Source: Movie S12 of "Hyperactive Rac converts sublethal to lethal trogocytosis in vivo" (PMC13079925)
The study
The authors examine how border cells, a small group of migratory follicle cells, interact with the much larger germline nurse cells in fly egg chambers, and what constitutively active Rac (RacG12V) in border cells does to the egg chamber. An egg chamber has 15 nurse cells and one oocyte, surrounded by somatic follicle cells.

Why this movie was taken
It is a drug-treatment condition testing the contribution of caspases. slboGal4 drives UAS-RacG12V in border cells; egg chambers were treated with the pan-caspase inhibitor Q-VD-OPh (100 µM) for 30 min before imaging. Green: border cell membranes (slbo4x-PH-EGFP). Magenta: histone in nuclei (Ubi-His-RFP, ubiquitin promoter). Grey: overlaid DIC transmitted light. Single panel; single z-slices every 5 min; printed clock runs from 0 to 150 min. Scale bar 20 µm.

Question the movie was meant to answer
When caspases are inhibited in an egg chamber whose border cells express RacG12V, what happens, if anything, to the egg chamber and its nuclei over time?

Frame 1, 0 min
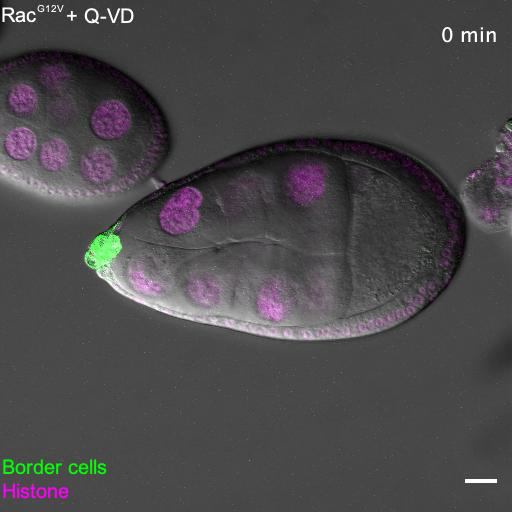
The border cells are active Rac-expressing follicle cells facing a germline many times their size. Normally, 15 polyploid nurse cells supply the oocyte through ring canals, while the somatic follicle epithelium encloses them all. During stage 9 to 10A, border cells detach from the anterior epithelium and migrate between nurse cells toward the oocyte [PMC3700948], using Rac to drive protrusions. Earlier work showed that constitutively active Rac blocks this migration and can lead to death of the whole egg chamber. Germline death in mid-oogenesis, as after starvation, requires the caspase Dcp-1 [PMC8228772], so Q-VD-OPh tests whether the damage needs caspases.

The chamber is still intact and smoothly egg-shaped. The oocyte takes up only about the posterior third of its 240 µm length, with columnar follicle cells covering it, which suggests stage 9 rather than stage 10. The PH-EGFP-labelled border cells are clustered at the anterior tip, consistent with blocked migration, although at this stage one frame cannot exclude a late start. Nurse cell boundaries are clear, and histone still fills large, separate nuclei. The two nurse nuclei nearest the border cells look unusual: one is deeply indented, the other has crescent-like histone signal, while nuclei in the younger neighbouring chamber are round. This may be early local stress or pulling by the border cells, but a single optical slice cannot exclude a normal lobed shape or an oblique cut.

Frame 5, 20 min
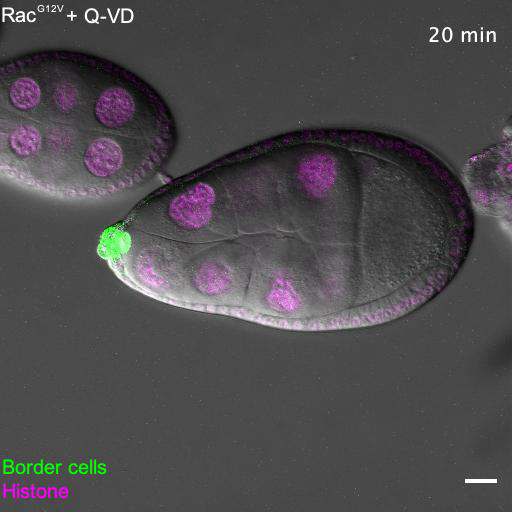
The germline is still holding together, but its nuclei are losing their rounded outlines. The indented nurse nucleus near the border cells deepens its cleft and becomes almost heart-shaped, while a nucleus farther back on the opposite side turns angular by 15 to 20 min. Deformation is therefore not confined to the nurse cells nearest the cluster, which weakens the earlier idea of purely local pulling. Altered actomyosin forces transmitted through the nurse cells, or early loss of nuclear stiffness, could probably produce this. The chamber also shifts in the optical slice, so part of the change may be a new cut through lobed nuclei.

Histone remains inside every nucleus in view, without the compact condensation typical of apoptosis, and nurse cell boundaries and the oocyte border persist. The border cells push a blunt bulge toward the germline at 5 to 10 min and then round up, without leaving the anterior tip. The younger chamber's nuclei stay round.

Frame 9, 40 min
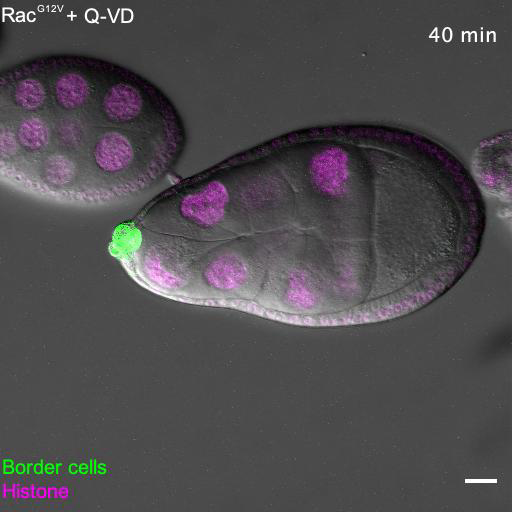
The nurse nuclei keep losing their regular shape, slowly, while the egg chamber around them stays alive-looking and compartmentalised. The heart-shaped nucleus near the border cells broadens into a three-lobed form as its cleft opens, and the posterior nucleus on the same side becomes longer and scalloped. Across the chamber, the angular nucleus narrows irregularly, although more nuclei entering focus in the younger chamber show that the slice has shifted. Those neighbouring nuclei remain round, so a general effect of culture or drug on nuclear shape is less likely, though they are also at an earlier stage.

The follicle-covered flank also dips inward more deeply along the nurse cell region, which could reflect uneven tension or a small rotation. Histone stays inside the nuclei, nurse cell borders persist, and the oocyte has not grown, so there is no sign of nuclear rupture or of nurse cells dumping their cytoplasm. The border cells remain at the anterior tip as a rounded, lobed cluster.

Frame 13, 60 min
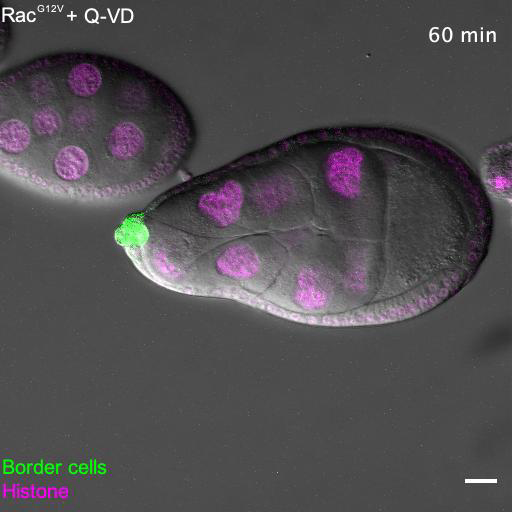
The egg chamber is failing to grow, although an hour into imaging its nurse cells show no sign of dying. Its optical section is about 3% smaller than at the start, whereas a LacZ control chamber in a companion movie enlarged by about 9% in its first 50 min. Tilt could hide a little growth, but the shallow inward dip of the follicle-covered flank also persists. Nurse cell borders remain continuous and become easier to follow, and histone stays within large nuclei without condensing or spilling into the cytoplasm. The oocyte does not enlarge, so dumping has not begun.

Nuclear deformation no longer looks clearly progressive. The nucleus near the border cells stays heart-shaped, and the one beside the oocyte gains a notch on its posterior side. The crescent-like nucleus beside the cluster fades and shrinks in section, probably because it is leaving the optical slice, since nuclei in the younger chamber also change focus while staying round. My earlier suggestion of a steady loss of nuclear shape was therefore too strong; stable lobing cut at different depths could explain much of it.

The border cells briefly become angular at 45 min, then round up again at the anterior tip. Their membranes remain dynamic, but the cluster does not advance. The intact nuclei are compatible with caspase protection, but cannot establish it.

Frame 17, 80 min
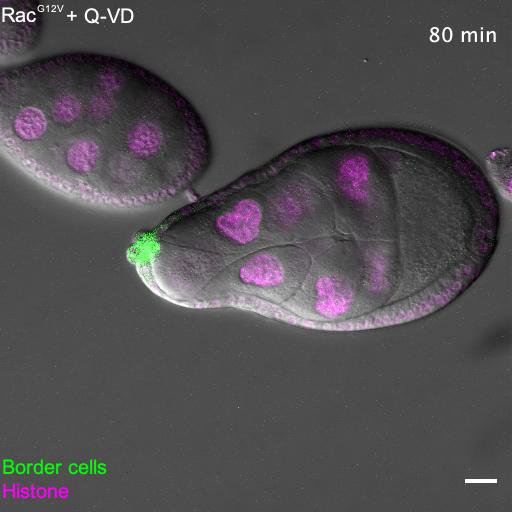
The egg chamber begins to narrow behind its anterior end and loses section, while its germline stays alive-looking and compartmentalised. Both flanks are more pinched, the width there falls slightly to about 74 µm, and the whole section is now roughly 4% smaller than at 0 min. Contraction of the follicle cells or the nurse cell cortex, or loss of germline volume, could do this; rotation could contribute. Most nurse nuclei still hold their histone within definite outlines, the heart-shaped one keeps its form, and the one on the flank near the oocyte remains notched. Nurse cell borders and the oocyte border persist without oocyte enlargement, so dumping has not begun.

The crescent-like nucleus beside the border cells fades to a faint haze by 65 to 70 min and does not return. Loss from the optical slice remains likely, because nuclei in the younger chamber also change focus, but histone leakage from this one nucleus cannot be excluded. Its cell stays bounded and shows no condensed fragments.

The border cells become somewhat smaller in section and more irregular, with small lobes facing away from the germline at 80 min. Rac-driven membrane remodelling probably continues without forward movement.

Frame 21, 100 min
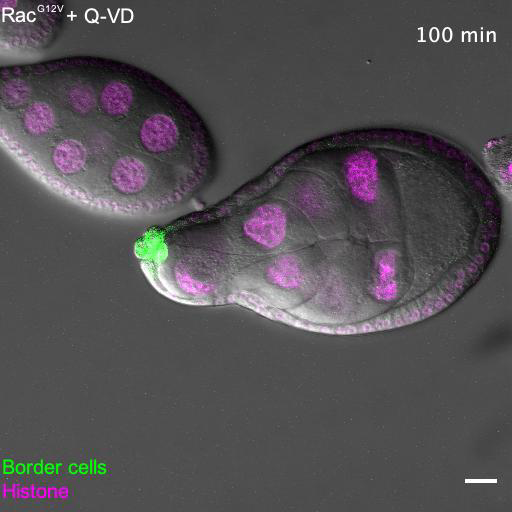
The egg chamber is now clearly constricting: a neck forms behind the anterior nurse cells and separates an anterior knob from the main body. The neck narrows from about 74 to 65 µm in 20 min as the follicle-covered flank folds in, and the chamber's section is about 7% smaller than at the start. A LacZ control chamber in a companion movie grew by about 19% over the same 100 min, so shrinkage is abnormal here, although slight tilt may exaggerate it. Tension in the follicle cells, contraction of the nurse cell cortex or loss of germline volume could each contribute.

The missing anterior nucleus was not lost. Its crescent of histone reappears beside the border cells from about 90 min and is distinct by 100 min, so my concern about leakage is now weak, and it had probably just left the optical slice. Its histone lies along the outer side of the nurse cell, so the nucleus may be flattened there or cut through a curved lobe.

The same refocusing explains other changes: the notched flank nucleus fades while a narrow-waisted one beside the oocyte sharpens. The heart-shaped nucleus loses most of its cleft without condensing. The border cells regain rounded lobes but remain at the tip. Nurse cell and oocyte borders can still be followed, without dumping.

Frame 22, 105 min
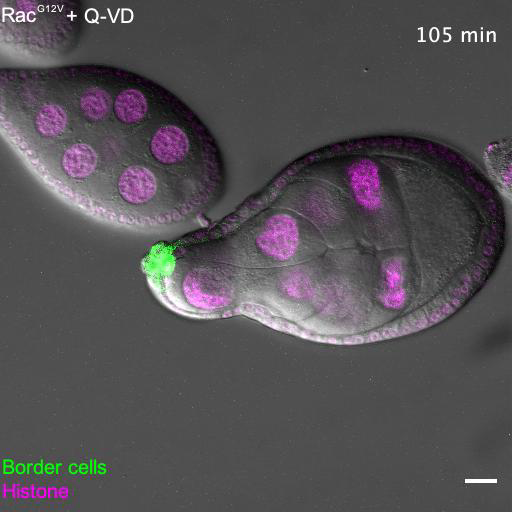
The germline remains intact, and the nurse cell beside the border cells now appears to hold a large, rounded nucleus rather than a thin, flattened one. Its histone crescent broadens along the outer side, and a dimmer region fills in a nearly circular profile facing the chamber interior. My suggestion of flattening is therefore weaker. The dim part may be nucleus lying mostly outside the slice, or chromatin may be concentrated against one side of the envelope. Uneven chromatin could signal stress, but this nucleus already had a crescent at 0 min and shows no compaction into fragments, so it does not look like advancing death.

The whole field shifts over these 5 min and the focus changes with it: the formerly heart-shaped nucleus shows a shallow notch again, and a hazy neighbour spreads. Nurse cell and oocyte borders persist without oocyte enlargement, and the border cells stay compact at the anterior tip.

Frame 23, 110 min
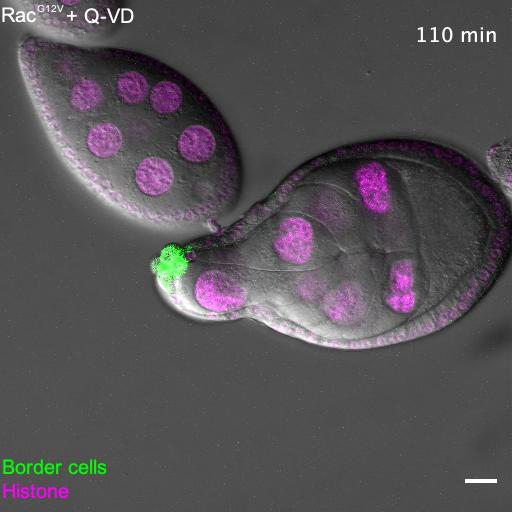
The germline is still intact, and the nurse cell beside the border cells proves to have a full, rounded nucleus. Histone now fills most of the profile that was a crescent with a dim interior 5 min ago, leaving only a paler posterior edge. Chromatin is unlikely to redistribute that far so quickly, and the whole field has shifted again, so the crescent was most likely an oblique cut. This corrects my earlier suggestions of flattening and of chromatin gathered against one side of the envelope.

The hazy nucleus on the same flank also gains a defined, rounded outline with histone inside, while its anterior neighbour fades. The waisted nucleus beside the oocyte keeps its constriction and shows smaller lobes at one end. Real lobing therefore persists there, without scattered fragments.

The border cells show more distinct rounded lobes, some facing outward, but remain at the anterior tip. Nurse cell and oocyte borders hold, with neither collapse nor dumping.

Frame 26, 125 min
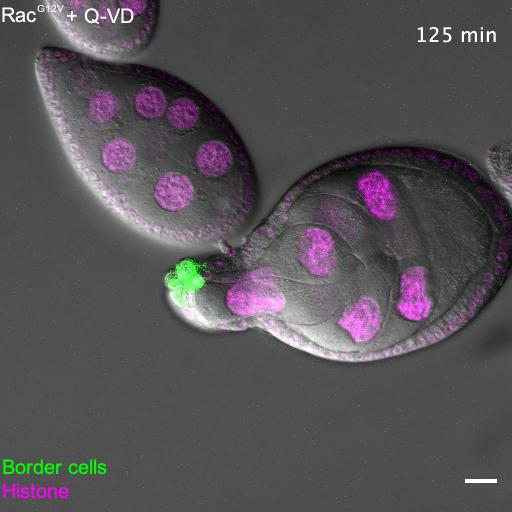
The anterior nurse cell's nucleus is now moving away from the border cells and squeezing into the chamber's narrow neck. Its rounded profile elongates by 115 min. By 125 min it lies beside the inward fold of the follicle epithelium, with a lobe pointing posteriorly and cleared cytoplasm behind it. Cytoplasm pushed backward, probably by contraction around the anterior end, could carry it there. Early dumping-like flow is another possibility, but the oocyte has not visibly grown. The haze across the adjacent nurse cell border may be a second nucleus entering focus.

Other nuclei also distort: the formerly heart-shaped one narrows and its cleft deepens, while the flank nucleus sharpens into an angular form. The same six nuclei stay round in the younger chamber, so refocusing alone, which I favoured earlier, no longer explains everything.

The border cells remain lobed at the tip. Histone stays in definite nuclei without fragmenting, and the main nurse cell and oocyte borders persist. The chamber is therefore deforming without evident collapse.

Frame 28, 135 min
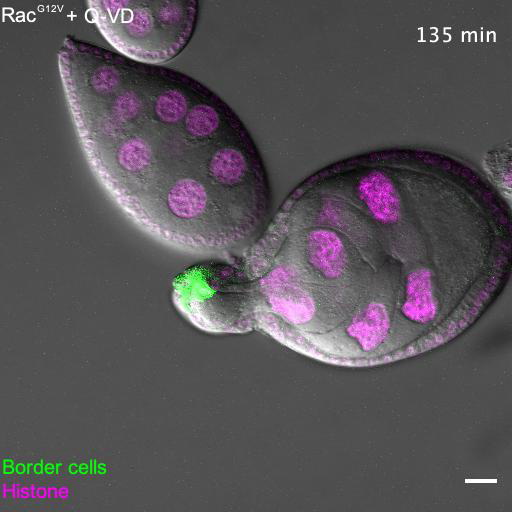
The anterior nurse cell's nucleus clears the neck, moving out of the anterior knob into the main chamber, while the border cells stay behind at the tip. At 130 min it is still wedged in the constriction. By 135 min it lies just posterior to it, having travelled about 21 µm in 10 min while its two neighbours moved only 6 to 7 µm, so neither chamber drift nor refocusing explains the shift. Its path fits cytoplasm being squeezed backward as the neck tightens: the follicle epithelium folds in further, leaving the knob with germline cytoplasm but no nurse nucleus in the slice. The force could come from the follicle cells, nurse cell cortical actomyosin, or both; the movie cannot tell which.

The border cells send a blunt point posteriorly, where nurse cell borders converge into the neck, and small follicle nuclei crowd beside them. Active Rac still lets them protrude, but the cluster does not advance.

The hazy part travels with the bright part, so it is either a lobe of the same nucleus or a second nucleus carried along. Histone remains in defined nuclei without fragmenting. Some inner nurse cell borders look interrupted, which could be early membrane loss or a change of slice. The oocyte shows no clear enlargement, so dumping remains unsupported.

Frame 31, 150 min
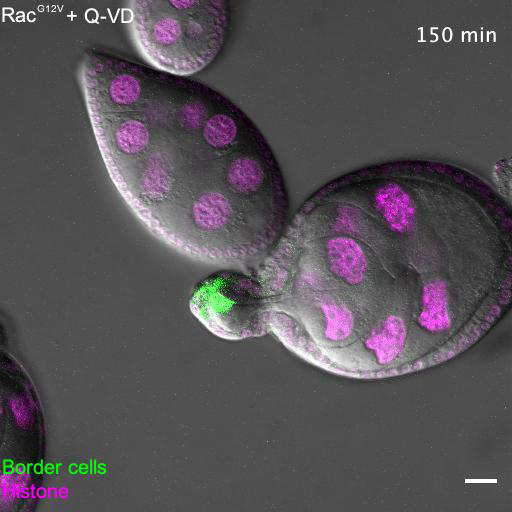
The anterior nurse cell's nucleus completes its passage and settles in the main chamber, while the germline's internal borders fade around it. It keeps closing on the next nucleus until 145 min, then slows, its outline sharpening and its anterior side becoming concave. The hazy part shrinks, separates and fades, so it is more likely a second nucleus leaving the slice, or a lobe connected out of plane, than spilled histone. The follicle epithelium folds in from both sides, leaving a neck only about 40 µm wide across which nurse cell borders converge. Border cells and crowded follicle cells now fill much of the knob, and the border cells' PH-EGFP profile becomes patchier without the cluster leaving the tip.

The oocyte border has lost more than half its original DIC contrast and its outer part is hard to trace, as is the nurse cell border beside the waisted nucleus. Nuclear outlines in the same slice stay sharp, so real membrane loss is likely, although the chamber's rotation also lowers contrast. Yet the nurse nuclei keep large sections without fragmenting or collapsing into compact lumps, and the oocyte does not visibly grow. With caspases inhibited, this chamber therefore deforms without overt nuclear death over 150 min. In an untreated RacG12V companion movie, nurse nuclei condense into bright rings and lumps from about 105 to 110 min. This is compatible with caspase inhibition preventing or delaying condensation, but one chamber of each kind cannot establish it.

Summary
Border cells use Rac to protrude and crawl between nurse cells toward the oocyte. Here, constitutively active Rac leaves them at the anterior tip for all 150 min; they remodel their membranes and, from about 125 min, point posteriorly without advancing. From 0 to 60 min the germline keeps clear cell borders and large, histone-filled nuclei, several of them lobed, and refocusing explains some of their shape changes. The chamber does not grow, however. Its section falls by about 3% by 60 min and 7% by 100 min, whereas a LacZ control in a companion movie grows by about 19% in 100 min. The follicle epithelium dips inward from about 40 min, and behind the anterior nurse cells the chamber narrows from about 77 µm at 40 min to 65 µm at 100 min and roughly 40 µm at 150 min, separating a knob from a rounder main body. The knob's nurse nucleus enters the neck by 125 min, clears it by 135 min and settles in the main chamber by 150 min. Contraction at the neck probably squeezes cytoplasm backward, but the force was not measured. By 150 min some nurse cell borders and much of the oocyte border have faded. Nuclei remain unfragmented, and the oocyte shows no clear growth.

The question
With caspases inhibited, the RacG12V chamber still shrinks slightly, pinches into a knob and main body (60 to 150 min), and has a nurse nucleus displaced through the neck (125 to 150 min). Its germline borders fade late. Nuclei become irregular but keep large, histone-filled sections, without apoptotic-looking condensation. In the companion RacG12V movie without inhibitor, the chamber also shrinks and its nurse cell borders fade, but nurse nuclei then condense into bright rings and compact lumps from about 105 to 110 min. Shrinkage and deformation therefore probably do not require caspases, while caspases may be needed for, or hasten, chromatin condensation, assuming Q-VD-OPh worked. The answer is partial: there is one chamber of each kind, at different stages and with an unknown start of death, and no drug-only control or caspase reporter. Condensation might simply have come after 150 min.

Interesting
1. The neck tightens where follicle cells bunch and fold inward (80 to 150 min). Border cells could be altering epithelial tension, the nurse cell cortex could be contracting, or the epithelium could be closing around a germline losing volume. I am confident of the constriction but not of its source. Imaging myosin, laser cuts at the neck and Rho kinase inhibition would test this, with three-dimensional volume measurement.

2. Germline borders fade between 125 and 150 min while several nuclei stay sharp in the same slice, and the oocyte border's contrast drops to less than half its starting value. Nurse cells may be losing membranes and merging before their nuclei die. I am moderately unsure, because DIC contrast also depends on focus and on the chamber's rotation. A germline membrane marker, z-stacks and a cytoplasmic photoconversion test for mixing would decide.

3. Nurse nuclei stay lobed or angular while those in the younger chamber stay mostly round, and histone signal in the two beside the oocyte nearly doubles without their sections shrinking. This could reflect germline stress, weaker lamina support, early chromatin change, stage, or nuclei coming into focus. I am confident of the shape difference but not its cause. Stage-matched controls with lamin labelling and three-dimensional imaging would separate these.

